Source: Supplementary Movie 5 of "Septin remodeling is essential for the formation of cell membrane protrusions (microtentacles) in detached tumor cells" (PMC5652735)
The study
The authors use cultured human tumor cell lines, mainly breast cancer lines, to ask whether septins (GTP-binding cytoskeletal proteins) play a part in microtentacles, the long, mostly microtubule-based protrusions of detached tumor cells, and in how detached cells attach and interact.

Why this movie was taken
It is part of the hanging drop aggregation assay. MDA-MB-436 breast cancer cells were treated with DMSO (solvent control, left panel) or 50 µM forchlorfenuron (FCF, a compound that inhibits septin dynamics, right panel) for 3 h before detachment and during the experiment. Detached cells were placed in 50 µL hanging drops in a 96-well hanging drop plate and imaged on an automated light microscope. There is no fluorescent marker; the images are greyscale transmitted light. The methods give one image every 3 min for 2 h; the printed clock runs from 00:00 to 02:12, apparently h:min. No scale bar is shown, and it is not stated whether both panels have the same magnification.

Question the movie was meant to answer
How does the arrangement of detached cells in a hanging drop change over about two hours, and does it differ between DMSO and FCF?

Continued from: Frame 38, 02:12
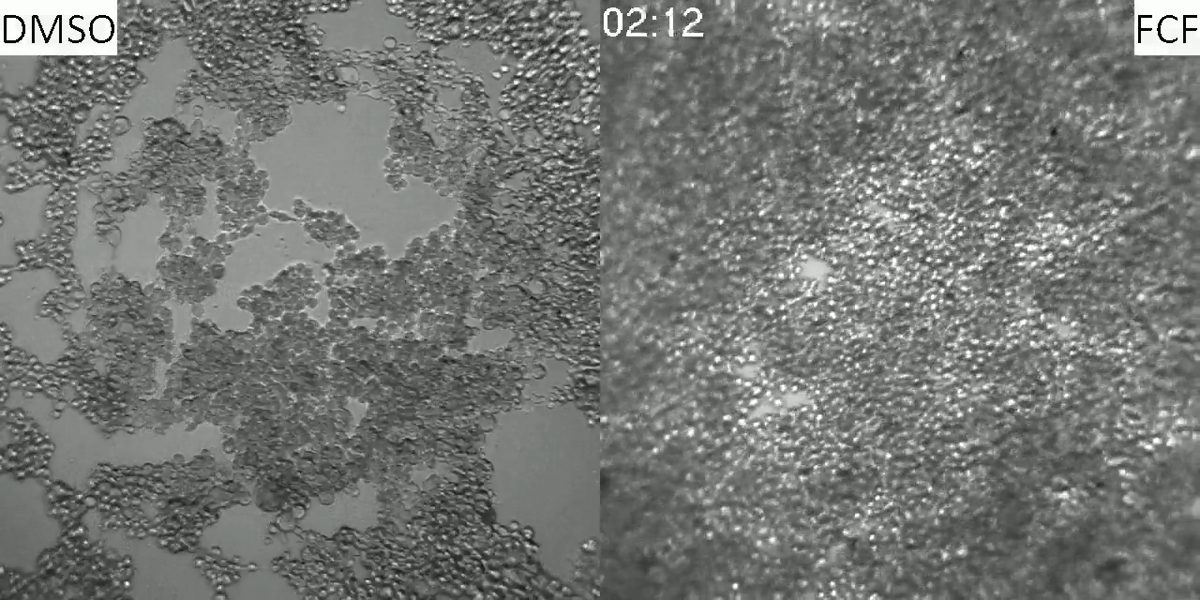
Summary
Detached MDA-MB-436 cells in a hanging drop have only each other to hold. They settle, touch and, if contacts last, can pull on one another. At 00:00 both populations form nearly continuous layers that then drift as wholes, with some local rearrangement. By 00:09 narrow clefts mark the DMSO layer, and by 00:21 it is tearing open while its cells cohere. The sides of the central gap part fastest until about 00:42, at roughly one cell diameter per ten minutes, and a strip of cells comes free by about 00:36. Retraction then slows to half that pace or less, though gaps keep enlarging, leaving chains and clumps of rounded cells. An abrupt shift at 01:45 to 01:48 widens the gaps a little more, and at 02:12 the network is open, branched and almost static. The FCF layer stays continuous; pale patches appear by 00:30, hold their places in the layer and end as a few small openings. Known mechanisms suggest that microtentacles start contacts, adhesion proteins secure them and actomyosin tightens them. The movie resolves none of these, and gravity or drop currents may contribute.

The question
The movie answers the question partly. DMSO cells change from a continuous layer (00:00) to a gapped layer (00:21, 00:42) and then a nearly settled network (01:36, 02:12). FCF cells keep a continuous layer with only small openings (00:42 to 02:12). The visible difference is clear: FCF-treated cells gather less, or more slowly, over about two hours. They are not simply left stirring, because from about 00:12 FCF cells keep their neighbours nearly as well as DMSO cells do. The cause is not shown. There is one drop per condition, and cell number or layer thickness may differ. Similar grain in sharp images makes a large magnification difference unlikely, and softer focus could hide fine gaps in FCF, though not ones as large as those in DMSO. The movie cannot separate weaker adhesion from lower cortical tension, or septin inhibition from other effects of FCF, which slows migration even in SEPT7-depleted epithelial cells (PMC7016606).

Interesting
First, the DMSO strip keeps its length as it comes free, shortens by about a sixth by 01:00, then holds until it curls from 01:39 and folds onto its base by 01:48. The missing recoil suggests little stored elastic tension. Adhesion may bring free ends into extra contacts, but the last step of folding coincides with the field-wide shift, so a drop disturbance could have swung it. Confidence is fairly high for the timing and low for its cause. Blebbistatin, tracer beads and faster imaging would separate tension, flow and recoil.

Second, DMSO cells hold chains yet stay rounded and do not compact by 02:12. Contacts may resist separation without spreading, perhaps because this line lacks surface E-cadherin. Yet it forms smooth, round spheres in longer suspension culture (PMC3790762), so compaction may only be slow. Confidence is fairly high for the shape and low for the cause. Longer imaging, E-cadherin expression or calcium chelation would test it.

Third, FCF openings persist at fixed places in the layer but stall. The cells may adhere without pulling, or simply be packed too densely to retract. Confidence is moderate for the stalling and low for the mechanism. Density-matched drops, gentle pipetting to test cohesion, FCF washout and septin knockdown would help.

